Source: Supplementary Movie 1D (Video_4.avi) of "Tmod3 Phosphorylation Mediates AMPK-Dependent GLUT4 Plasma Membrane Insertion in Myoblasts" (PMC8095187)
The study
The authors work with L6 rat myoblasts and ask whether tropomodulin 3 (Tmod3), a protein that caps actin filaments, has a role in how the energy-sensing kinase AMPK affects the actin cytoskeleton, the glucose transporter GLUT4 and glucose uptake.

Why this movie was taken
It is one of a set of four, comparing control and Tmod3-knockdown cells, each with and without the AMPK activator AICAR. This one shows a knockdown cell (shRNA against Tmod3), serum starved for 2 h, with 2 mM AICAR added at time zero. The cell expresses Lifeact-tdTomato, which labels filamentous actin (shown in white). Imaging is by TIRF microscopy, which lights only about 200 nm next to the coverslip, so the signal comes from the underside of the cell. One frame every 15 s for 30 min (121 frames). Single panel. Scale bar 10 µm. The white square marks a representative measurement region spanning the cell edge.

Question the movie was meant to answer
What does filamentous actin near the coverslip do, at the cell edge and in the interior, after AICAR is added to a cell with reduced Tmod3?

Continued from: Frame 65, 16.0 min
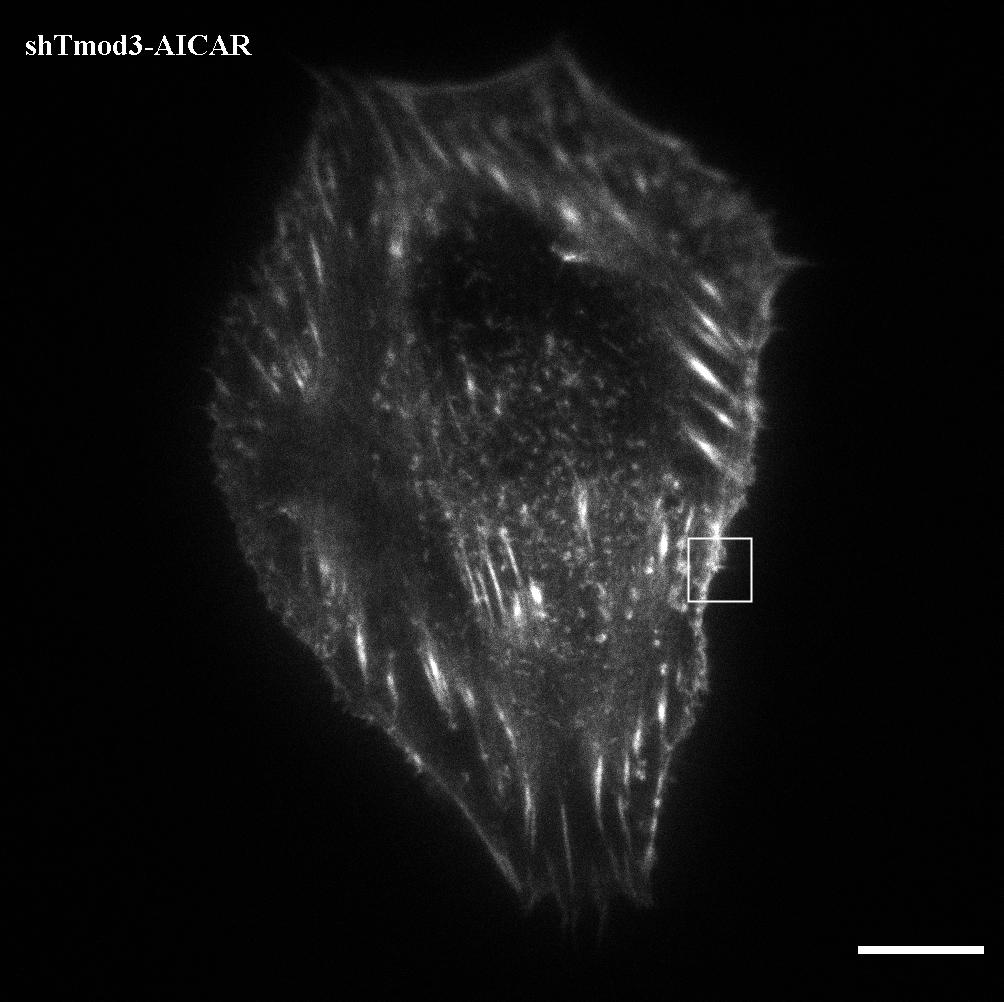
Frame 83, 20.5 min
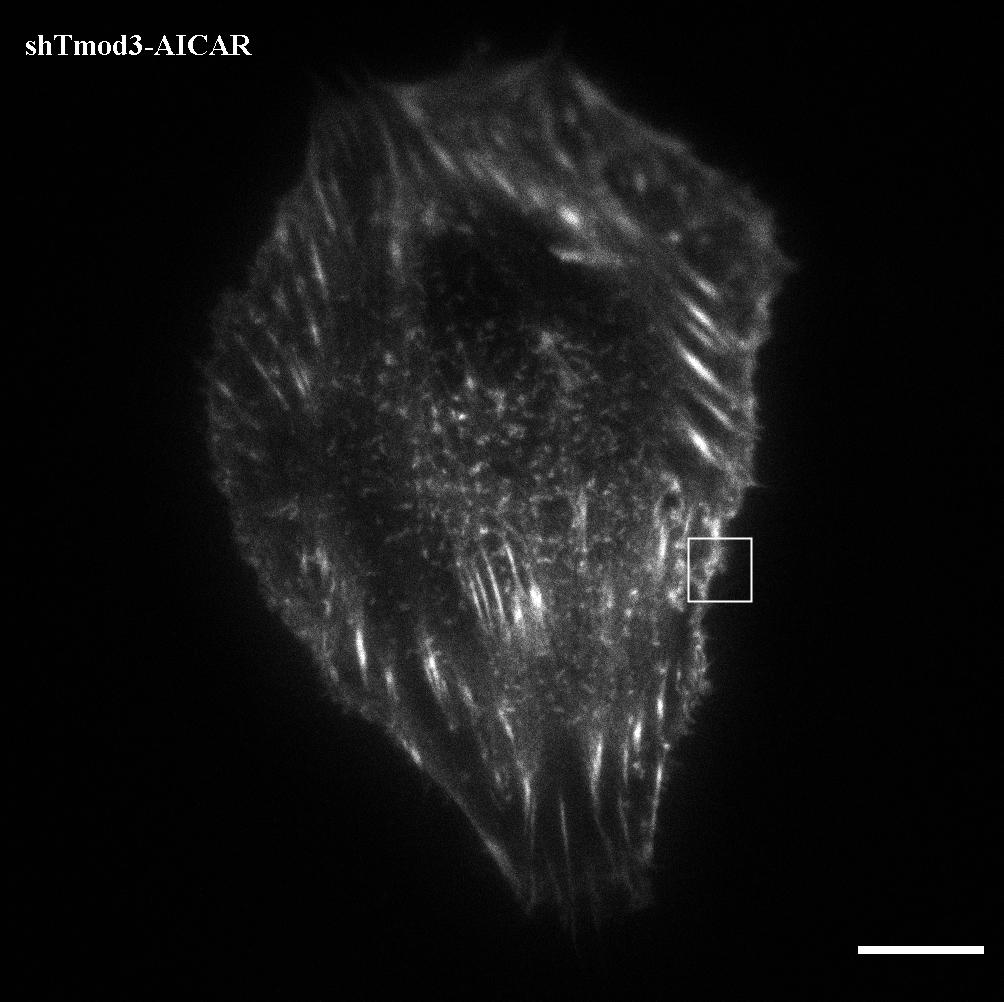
The myoblast is extending its fine ventral actin toward the far flank. In the central mesh the density of puncta and short, curved filaments is unchanged, but in the strip beside it, where diffuse signal had dominated, puncta have become roughly three times more numerous. With Tmod3 scarce, the cell can evidently still nucleate these structures in new areas, probably through Arp2/3; thinning of a diffuse haze above them may also have made them easier to see. No dense patch has formed.

The flank bundles have slid about another 0.7 µm inward. The comb of ventral bundles keeps its place and spacing, while the former star-shaped focus has dimmed to a thin strand at the same site, probably as it lost some filaments or tension. Near the upper shoulder, rounded actin-poor gaps in the cortex have widened; vesicles pressed against the membrane or local lifting could both produce them.

At the upper margin, an actin-rich spot appeared at about 18 min nearly 3 µm beyond the inward-bowed edge and is now joined to it by faint signal. It is probably the tip of a thin protrusion that touched down before its base came within reach of the evanescent field. The spike at the shoulder has shortened, consistent with retraction.

The measured edge keeps its cortical band and shows no broad ruffle, so any AMPK effect there remains modest in this cell.

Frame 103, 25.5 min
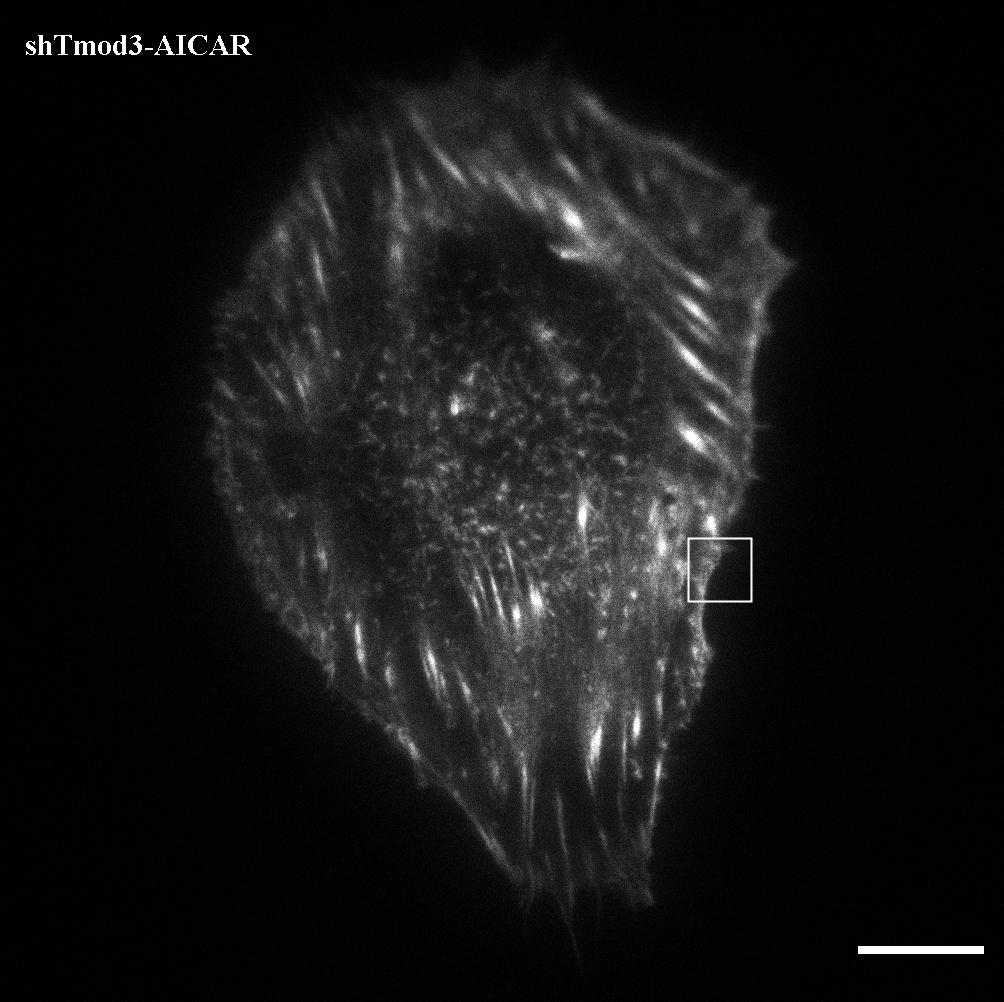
The myoblast is reinforcing selected actin structures while the fine mesh around them keeps turning over. Beside the ventral comb, the thin strand left from the star-shaped focus has brightened again into a spindle-shaped bundle at the same site, rising from about 21 min and back near its earlier signal by about 24 min. One structure has thus weakened and recovered in place, as expected of a crosslinked bundle anchored at a ventral adhesion whose load or filament supply varies. A compact punctum in the central mesh has also grown within the past minute, probably by local nucleation.

Toward the narrow end, fine puncta have given way to diffuse actin with longitudinal streaks and one bundle has strengthened, consistent with filaments aligning under tension. The flank bundles have slid inward again, by about 0.5–0.7 µm.

The upper margin is being reshaped from both sides: the corner opposite the shoulder has retracted by nearly 3 µm, while a dim protrusion pushed out from the bay between the corners and has begun to withdraw. Together they replace an inward-bowed edge with a rounded one. The gaps near the upper shoulder have partly filled, which fits transient vesicles or membrane lifting. Most bundles hold.

At the measured edge, the rim is thin and slightly indented without a broad ruffle, so there is still no strong edge response to attribute to AMPK.

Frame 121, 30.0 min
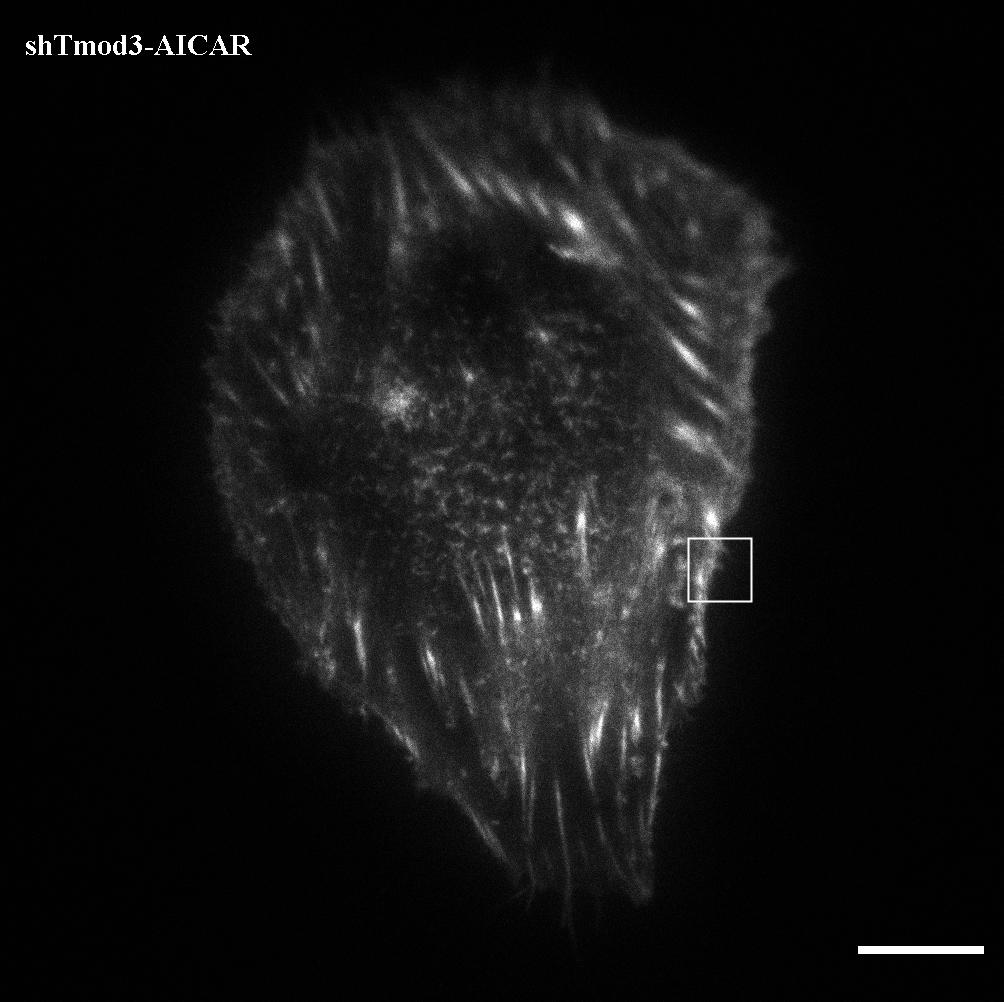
The myoblast has restarted local actin assembly in two steps. The compact punctum seen earlier grew into a dense focus of about 7 µm², peaking near 27 min, then loosened and dispersed by 28 min. As it faded, a frayed patch rose between 28 and 28.5 min about 5–6 µm farther toward the far flank, where there was only sparse actin before. That patch, about 3–4 µm across, is still present and has drifted about 1 µm back toward the centre. Overlap of one site's decay with its neighbour's rise suggests that activity spreads through the cortex, as in the early ring, although two independent bursts could look the same. The branched nucleation proposed for the early patch probably builds these too. Burst formation was therefore intermittent rather than lost after AICAR, and Tmod3 scarcity does not prevent it.

The ventral comb and the spindle-shaped bundle persist, supporting crosslinking or anchorage. The inward-sliding flank bundles remain, but the lowest has dimmed and become more diffuse. The upper margin has drawn back along most of its width, including the bay between the former corners.

At the measured edge, the cortical rim is brighter and more continuous than 4.5 minutes ago, with tiny spikes but no broad ruffle. The gain is about a tenth and does not exceed the region's earlier peak. This could be a modest AMPK-driven gain or ordinary cortical turnover; only comparison with the other three conditions can separate them.

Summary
This myoblast combines an anchored framework of actin bundles and cortex with a fine ventral mesh that rearranges within 15 s frames. Scarce Tmod3 should leave more pointed ends uncapped, yet both systems persist, and mesh density and contrast stay nearly constant after the early burst. A patch already starting at time zero grew from a fixed centre to almost 9 µm across by 2.5 min, hollowed into a ring, opened at about 4 min and shrank to two foci that were gone by about 9 min. The sequence is that of an expanding ventral actin wave, probably built by branched nucleation. At 25–30 min a smaller focus grew and dispersed, and a patch rose 5–6 µm away as it faded. Meanwhile bundles on the flank above the measured region slid about 4 µm inward over the half hour, a small actin bundle near the ventral comb weakened and recovered in place, and the upper margin lost its pointed corners and rounded, mainly after 16 min, as a short-lived protrusion filled the bay between them. Most of the footprint stayed attached.

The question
The movie answers partly. At the measured edge, the cell kept a thin rim that drew inward by roughly 1 µm, with small spikes but no broad ruffle; actin per area there rose at 12–15 min, fell, and partly recovered by 30 min. In the interior, transient bursts (0–9 and 25–30 min) sat on continual mesh turnover, and the mean signal of the cell stayed within about 3%. This cell therefore shows no strong, lasting actin gain after AICAR. In the companion movies, one cell each, the signal in the marked region ended about 18% higher in the scrambled cell given AICAR, near its start in the untreated scrambled cell, and about a quarter lower in the untreated knockdown cell, whose overall signal also fell by about a fifth. That pattern fits a blunted response after Tmod3 loss, but the regions differ in type and single cells cannot establish it; AMPK activity and knockdown were not visible here.

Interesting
First, the central patch became an expanding ring and the late focus was followed by a neighbour. This could reflect excitable assembly, in which activation spreads and local inhibition follows. The sequence is clear; the mechanism is a guess. The scrambled cell given AICAR made a similar patch from about 6 min that travelled to its margin, and I found none in the untreated cells, but the patch here began too early for AICAR, so AICAR is unlikely to be required and Tmod3 loss is not. Imaging an Arp2/3 subunit with a membrane marker, with and without CK-666, would test branching and membrane approach.

Second, the flank bundles slid steadily, at about 0.12–0.15 µm/min, while the nearby margin moved in by less than 1 µm. The smooth path favours sliding over replacement of old bundles by new ones, though growth at one end with loss at the other remains possible. In other cells, adhesion sliding follows a local rise in traction (PMC11217342), and AMPK acts at tensed bundles by phosphorylating VASP (PMC4714978), so a link is conceivable but untested here. Paxillin imaging with photoactivated actin would separate these.

Third, the upper margin changed from inward-bowed between sharp corners to rounded. Corner adhesions may have released, perhaps with altered contractility; the shape change is certain, its cause is not. Traction-force microscopy, paxillin imaging and more vehicle-treated knockdown cells would show whether AICAR is needed.

